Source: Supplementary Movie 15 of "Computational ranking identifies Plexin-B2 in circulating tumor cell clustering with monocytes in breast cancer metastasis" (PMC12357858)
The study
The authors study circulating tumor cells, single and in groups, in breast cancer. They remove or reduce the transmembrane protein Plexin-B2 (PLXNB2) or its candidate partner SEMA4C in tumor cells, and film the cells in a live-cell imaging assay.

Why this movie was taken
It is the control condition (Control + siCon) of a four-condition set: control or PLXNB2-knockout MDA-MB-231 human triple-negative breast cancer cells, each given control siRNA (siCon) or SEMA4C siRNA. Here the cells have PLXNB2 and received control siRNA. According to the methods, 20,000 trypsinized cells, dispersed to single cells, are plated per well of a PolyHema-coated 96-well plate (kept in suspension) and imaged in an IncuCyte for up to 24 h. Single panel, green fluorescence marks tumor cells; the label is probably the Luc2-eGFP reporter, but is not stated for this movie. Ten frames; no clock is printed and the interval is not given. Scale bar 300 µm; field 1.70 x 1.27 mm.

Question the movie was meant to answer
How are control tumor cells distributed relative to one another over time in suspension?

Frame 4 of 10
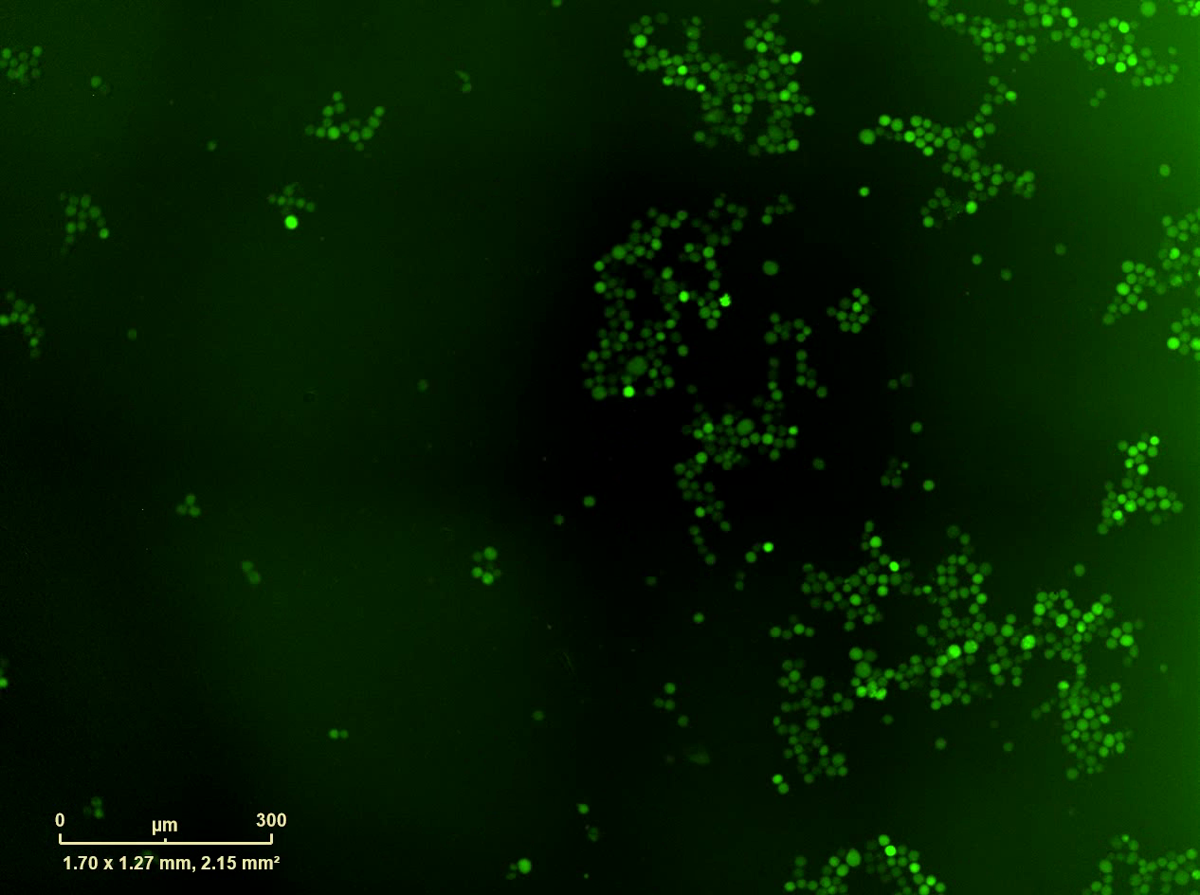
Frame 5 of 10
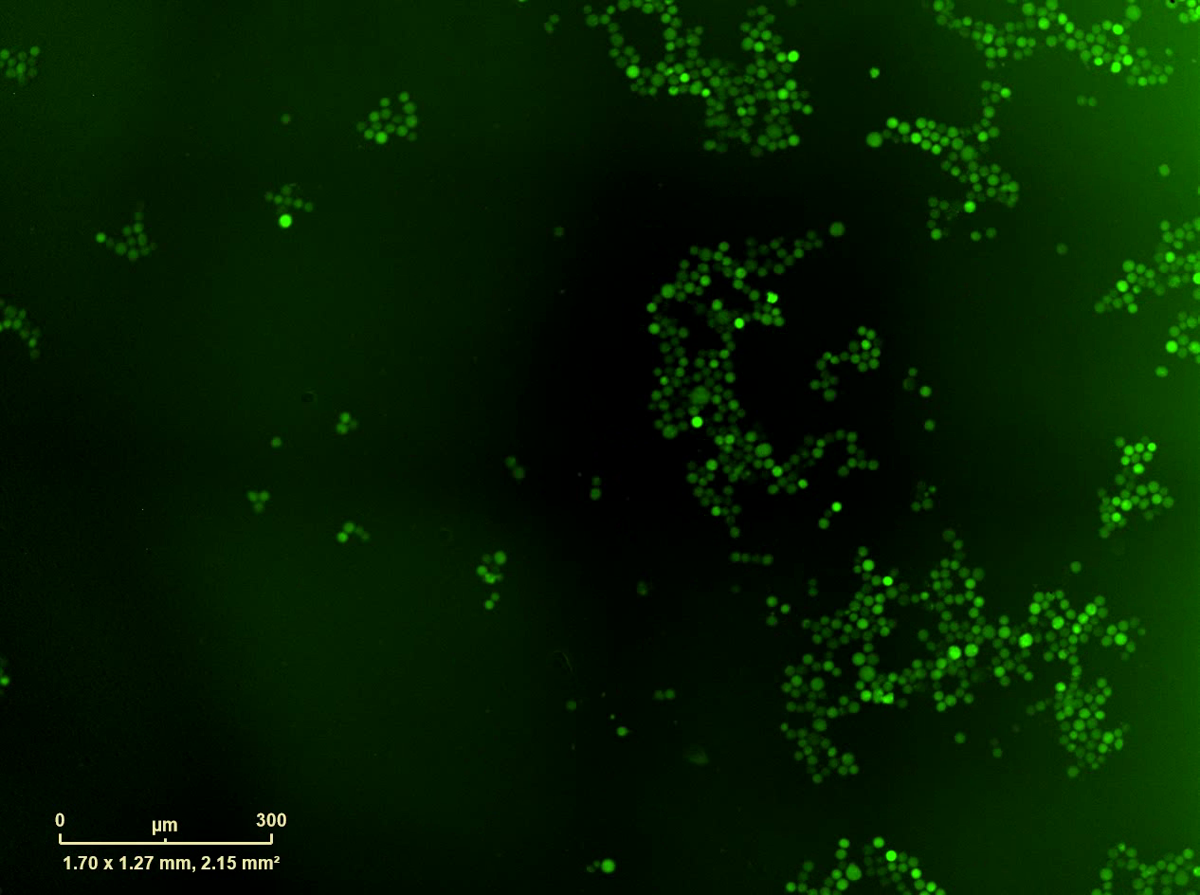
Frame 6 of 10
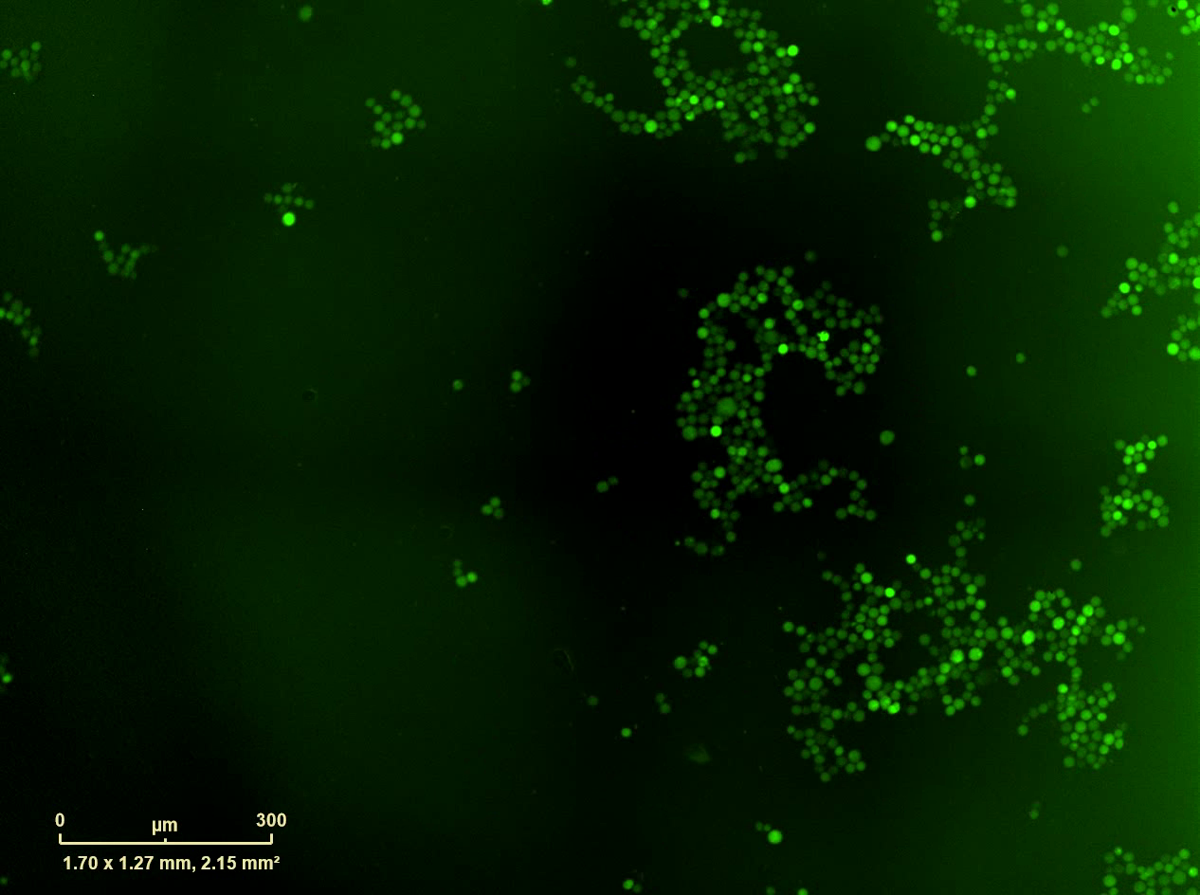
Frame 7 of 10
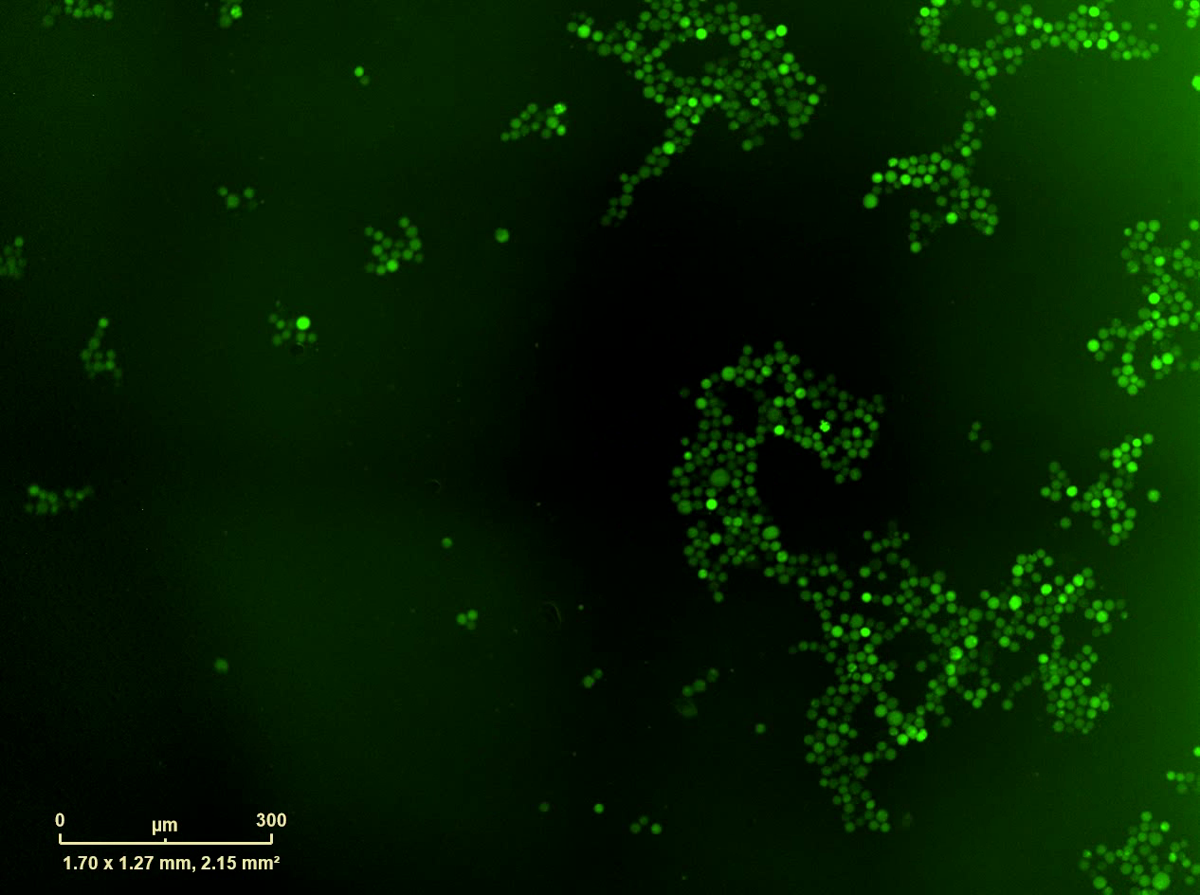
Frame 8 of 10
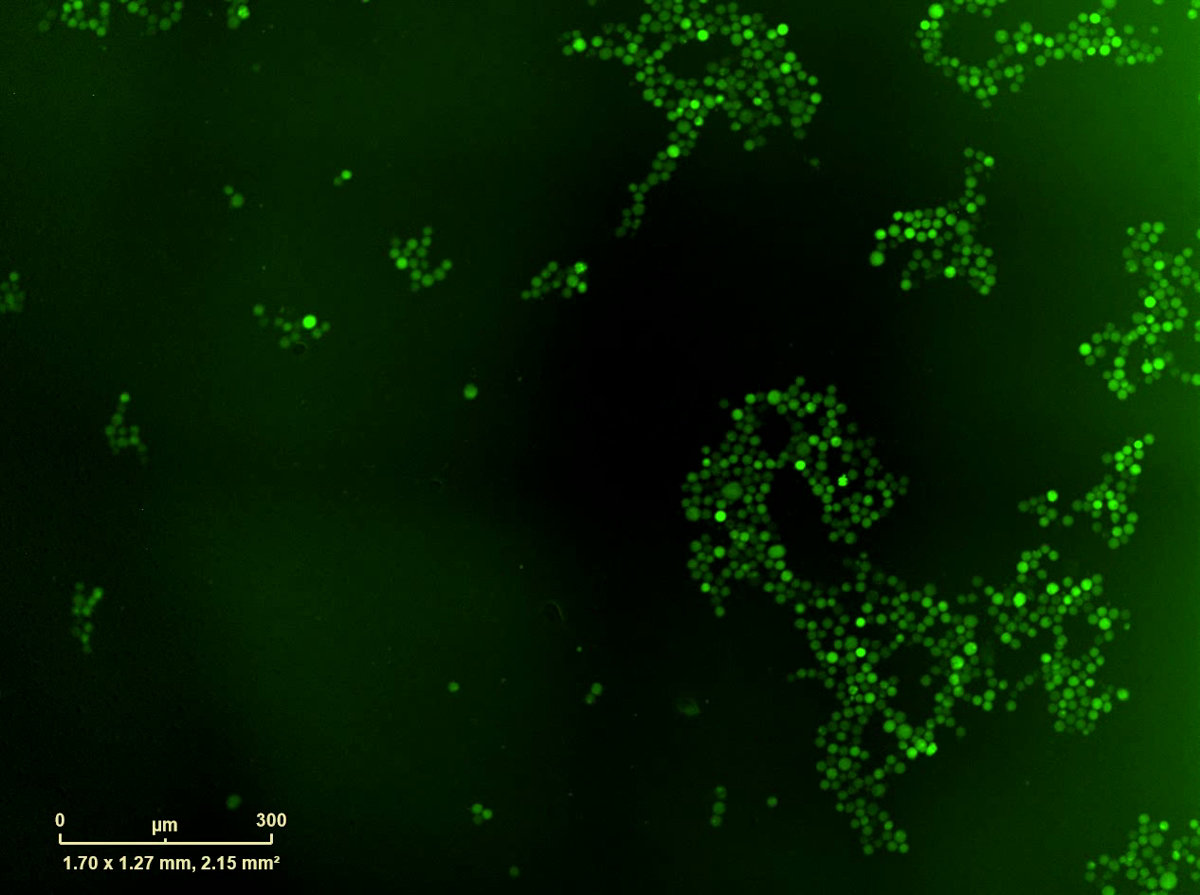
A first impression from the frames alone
Rafts behave like a floppy solid: neighbours and small pores persist while whole arms bend. Seen: bright and large marker cells keep nearly the same spacing through turning and docking. A small pore in the sheet's upper part appears to persist from frame 7 to frame 9 while the arms swing widely. Rafts join at their edges without visible mixing. Inference: contacts resist neighbour exchange but allow hinging, as in a colloidal gel near the rigidity limit, unlike a fluid tissue that rounds up. Clusters might then keep a record of their assembly order, which matters for clonal composition.

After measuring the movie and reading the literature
Tumor-cell rafts bend but tracked neighbours stay put
In one control movie, rafts of breast cancer cells swing, bend and dock edge to edge, yet of the touching pairs that could be tracked about 94-97% (for example about 789 of 839 in the last step) are still touching one frame later.

Some tests are missing. Nothing in this movie loads the rafts, the frame interval is not given, and the knockout wells contain no rafts of matched size. In the two other control movies my tracker failed on every real frame pair. What follows is therefore a measurement in one movie.

Control MDA-MB-231 cells start as scattered singles and gather into open rafts. The first reader proposed that rafts keep their neighbours and small pores while whole arms bend.

For the cells that could be tracked, this holds. Matched cells kept brightness rank with rho 0.96-0.99 from frame 4 to 9, while wrong seeds gave small matches with rho near zero. Brightness jumps affected about 1% of matches or fewer, against about 40% if cells were confused with neighbours. Of close pairs, about 549/564 stayed close in the best step and about 789/839 in the last; a looser matcher gave 92-96%. Over 7 to 9 about 732/794 remained, over 4 to 9 about 192/218.

Meanwhile the C-shaped raft bent. Local rotation over 7 to 9 differed by about 35 degrees across it while local scale stayed at 1.02. Close markers held their spacing (28, 28, 29, 27 px), but the arm neared the lower body from 138 to 83 px, so 'same spacing' is true only locally. One pore is recognisable in frames 6-9 by eye; two segmentations could not isolate it. After docking, 1 of 441 contacts among traced cells crossed between rafts.

Against this: the matcher favours rigid regions and collapses at 4 px of random motion. It matched 447 of 803, 712 of 878 and 503 of 890 detections in the last three steps, and the docking arm was poorly covered. New contacts formed at 4-8% per step. Rafts in other control movies become denser with time. Knockout cells, almost still, also kept 94-96% of close pairs.

Thus hinged, locally conserved rafts are seen; 'resists exchange', 'near the rigidity limit' and 'does not round up' are untested, as is any role of PLXNB2.

The paper plots only cluster area and number. The idea is known: MDA-MB-231 aggregates with branches and holes were described as kinetically trapped and solid-like, and TNBC contacts mature within 30-45 min. What remains new is the cell-by-cell count in bending rafts. A two-colour, minute-interval movie through compaction would decide whether assembly order is kept.

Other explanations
1) Slow viscous aggregate seen too briefly. For: retention falls to about 192/218 over 4->9; Movies 9 and 3 become denser by eye. Against: nothing in the data. About 0.5 as the longer-term truth; compatible with the best explanation.
2) No drive rather than resistance: nothing pushes cells past each other. For: rounded trypsinized cells on PolyHema; KO cells that barely move also keep pairs. Against: rafts do fold and collide. About 0.4.
3) Matcher artefact. For: it assumes local rotation and loses cells that rearrange; docking zones are unmatched. Against: brightness identity, random-seed null, looser matcher gives a similar answer. About 0.1 for the bulk, higher at docking zones.
4) PLXNB2/SEMA4C-specific rigidity. For: only the control well shows large rafts. Against: KO close pairs are also kept, though with no motion to challenge them. Not testable at matched size. About 0.1.
5) Duplicate frames: only 9/10, excluded. Rejected.

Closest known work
Nearest: PMC5006935 (opened), a commentary on Pawlizak et al. 2015 (original not found): MDA-MB-231 and MDA-MB-436 aggregates have rough surfaces, branches, protrusions and holes and were proposed to be kinetically trapped, jammed and solid-like, unlike rounded MCF-10A. Same cell line, same idea; differs in resting on aggregate shape and sorting. What is left as new: cell-by-cell neighbour counts in rafts while they bend and dock, in one movie.
PMC8616495 (opened): aggregation of 25 lines does not always give circular aggregates; MDA-MB-231 is one circularity example at 24 h; the passages read show no neighbour tracking.
PMC12881594 (opened): TNBC contacts mature in 30-45 min and MDA-MB-231 clusters stay intact under shear; explains durable contacts; bending and neighbour exchange not in the passages read.
PMC2912296 (opened): integrin-fibronectin liquid-to-solid change in CHO aggregates; other cells and method.
PMC7847029, PMC5828067, PMC8358026 (not opened): clustering kinetics and adhesion molecules.

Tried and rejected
Automatic pore area, two methods: merged with outside or split; not used. Tracking in Movies 9, 3 and KO 10: failed except on the duplicated last frames, even (for 9 and 10) with looser settings; because 4 px synthetic jitter also gives total failure, this cannot separate exchange, overlap of layers, dim signal and long intervals, and may be real rearrangement. The seed search also found nothing in KO 17/18; simple nearest-neighbour matching was used instead. Their 6->7 matches had rho 0.07-0.14 (wrong matches, discarded) and 8->9 are near-duplicates. Literature searches on jamming, gelation, spheroids, coalescence and Pawlizak gave no cell-tracked raft study.

